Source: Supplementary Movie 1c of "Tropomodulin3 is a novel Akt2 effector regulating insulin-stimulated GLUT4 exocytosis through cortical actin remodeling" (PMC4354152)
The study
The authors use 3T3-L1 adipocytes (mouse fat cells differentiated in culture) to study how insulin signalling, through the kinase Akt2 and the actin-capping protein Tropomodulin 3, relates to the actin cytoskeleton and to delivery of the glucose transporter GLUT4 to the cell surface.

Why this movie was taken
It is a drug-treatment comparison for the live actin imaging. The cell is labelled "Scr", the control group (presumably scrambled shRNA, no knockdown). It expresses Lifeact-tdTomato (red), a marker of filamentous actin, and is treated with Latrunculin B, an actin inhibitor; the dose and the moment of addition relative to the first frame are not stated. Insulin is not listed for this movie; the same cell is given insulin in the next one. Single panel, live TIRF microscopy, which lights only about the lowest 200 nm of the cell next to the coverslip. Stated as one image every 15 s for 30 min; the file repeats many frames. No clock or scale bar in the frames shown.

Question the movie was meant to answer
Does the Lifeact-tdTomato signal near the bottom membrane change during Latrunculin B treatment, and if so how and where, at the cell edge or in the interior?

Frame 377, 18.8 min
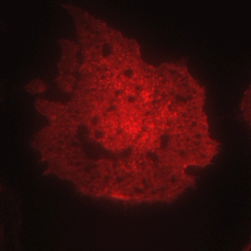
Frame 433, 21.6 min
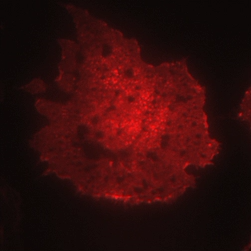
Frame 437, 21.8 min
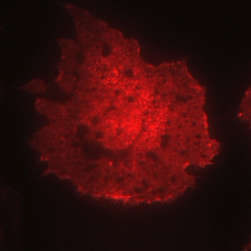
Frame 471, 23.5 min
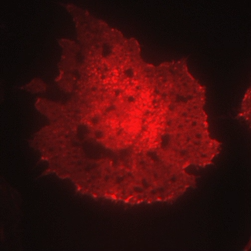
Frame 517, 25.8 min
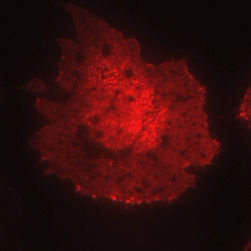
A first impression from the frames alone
Long-lived puncta occupy a sharply bounded crescent of the basal cortex, not the whole footprint. Seen: granules appear right of centre from about 17 min and become discrete dots from about 19.8 min. They then appear around the large upper hole and later down the left flank of the upper interior. By 27 to 30 min they form a crescent around a smoother central to lower-left area. The right border is abrupt and hardly moves for about 10 min, while the cortex beyond it loses its strands and becomes smooth. Known: Latrunculin B sequesters monomers throughout a cell, so uniform exposure alone would not draw such a border. Inference: the cortex probably has at least two basal domains. One holds anchored or protected actin (caveolae, clathrin plaques, a dense organelle-contact zone or a nucleation-rich patch), and the other is a thin lamella whose actin is only fast-turnover mesh. In a fat cell, such a domain could matter for where GLUT4 vesicles meet the membrane. The alternative is that the border marks where the thicker cell body presses on the coverslip, so that dots elsewhere are out of TIRF range or too dim.

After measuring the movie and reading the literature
Actin dots begin around a fat cell's centre
In the one fat cell filmed under an actin-blocking drug, bright actin dots built up first in an arc around the centre and appeared in the outer skirt only in the follow-up movie, after refocusing and insulin, so the arc is real but whether it is a special patch of membrane, the thicker cell body or a change in contact with the glass is untested.

The dots are real, in one cell of one Latrunculin cell filmed. After removing repeated frames, drift and lamp oscillation, bright dots in the crescent rise from about 1 per 1000 px in the first 10 min to 8-11 at 25-30 min, while the outer right and lower lamella gain none and the smooth core stays near 2; the outer left doubles to 3.4. The crescent gains about 40% in mean signal, the outer right none and the core 4%. The mask was drawn from that brightening, so sizes are inflated; bins set by early intensity alone give a weaker rise. Spiked dots are recovered about as often outside as in the core, so the lamella is not merely too dim. Most crescent dots last minutes (5 of 6 and 6 of 8 refound after six minutes), but so do the few elsewhere.

What it means is mostly untested. No membrane, contact, nuclear or organelle marker exists, there is no second Latrunculin cell, and the test of a pre-existing border was mixed: one horizontal band shows the edge at x = 165-166 from the start at 9 of 10 printed times, but only 9 of 16 rays matched.

Two permanent cortical domains is the weaker reading. In Movie 1d, the same cell refocused and given insulin, dots outside climb to 5-8 per 1000 px against 10-12 in the crescent (seen). That is confounded by the refocus and insulin, and the crescent's extra brightness remains. One undrugged cell (2a) shows by eye dots over the bright body and few in the smooth lamella, and 1a rises inward, but 1b does not and 2e is dotted nearly throughout.

I favour, at about even odds, an ordinary reading: clusters form earlier over the central cell body and later in the thin skirt. Focus or contact change is the main rival (25%), since dot density fell after refocusing and then recovered. A protected domain (15%) is not excluded, because the brightest early region is not the dotted one.

The source paper reports the dots and shows this cell in Supplementary Fig. 5a; I found no description of the crescent. Delayed, growing clusters after latrunculin are known in HeLa cells. What is left as new is a spatial order in one treated cell. A nuclear and membrane marker during Latrunculin, without refocus, would decide it.

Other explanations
1. Focus drift or the body settling onto the coverslip, bringing central structures into the evanescent field, about 25%. For: the authors refocused before 1d, and crescent dots fell after it (8.0 and 11.1 to 3.9 and 6.4) before recovering; so did raw contrast elsewhere. Against: dots persisted after refocus (9 of 11 and 9 of 16 maxima refound) and later sharpened; lamella intensity is flat while the crescent rises 40%. A change of contact distance cannot be excluded.
2. True basal domain with anchored or protected actin (caveolae, clathrin, nucleation-rich cortex), about 15%. For: bright core without dots; local 40% rise against 0% outside; equal spike-in recovery; the intensity step lasts through 1d. Against: dot restriction fades in 1d; part of the border is already there at 0-3 min; dots in the core and outside live as long. No marker tests it.
3. Lifeact-tdTomato collecting on or in organelles around the nucleus, about 8%; not testable without a marker.
4. Display or brightness artefact, about 2%. Against: negligible saturation, spike-in similar, rise survives normalisation.
Myosin-driven collapse into nodes/asters could be the mechanism under any of these; no flow or myosin was measured, so it is untested.

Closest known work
PMC5708734 (opened), nearest outside paper: in Lifeact-mGFP HeLa cells, 200 nM latrunculin A removes native actin clusters in 1-2 min, then larger clusters appear at 600-750 s and grow; it equates them with the nodes/asters of Luo et al. NRK cells did not do this up to ~1,000 s. Same: delayed, growing clusters after latrunculin. Differs: other cell type and drug form; passages read do not describe regional restriction. 
PMC4354152 (source, opened): same cell; reports dots inside and at the edge. Left as new: only the spatial order within the interior, in one cell.
PMC5316839 (abstract only, not opened): actin vortices, stars and asters self-organise in HeLa cortex, Arp2/3-driven.
PMC3423385 (abstract only): GLUT4 fusion sites and microtubules in 3T3-L1 TIRF; not about this.
PMC4914018 (commentary on the source) was not in the open collection. Searches on Cav-actin and on Latrunculin in adipocytes gave nothing closer; older non-open papers may exist.

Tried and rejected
Normalised DoG contrast energy alone did not separate the crescent, because holes and mesh texture dominate. A low dot threshold (0.06) gave about 20 against 9-16 per 1000 px, so 0.12 was chosen after seeing that. Whole-map correlation as a persistence test was rejected: it is 0.7-0.9 nearly everywhere because static holes dominate. The first crescent mask included a strip of bottom edge; it was removed from a check on, where skewness of absolute DoG no longer rose, so no claim rests on skewness. Ray-by-ray border matching was inconclusive; the border-step test used borders picked from late frames, which biases the late step upward. 2a and 2e were judged by eye, not measured.

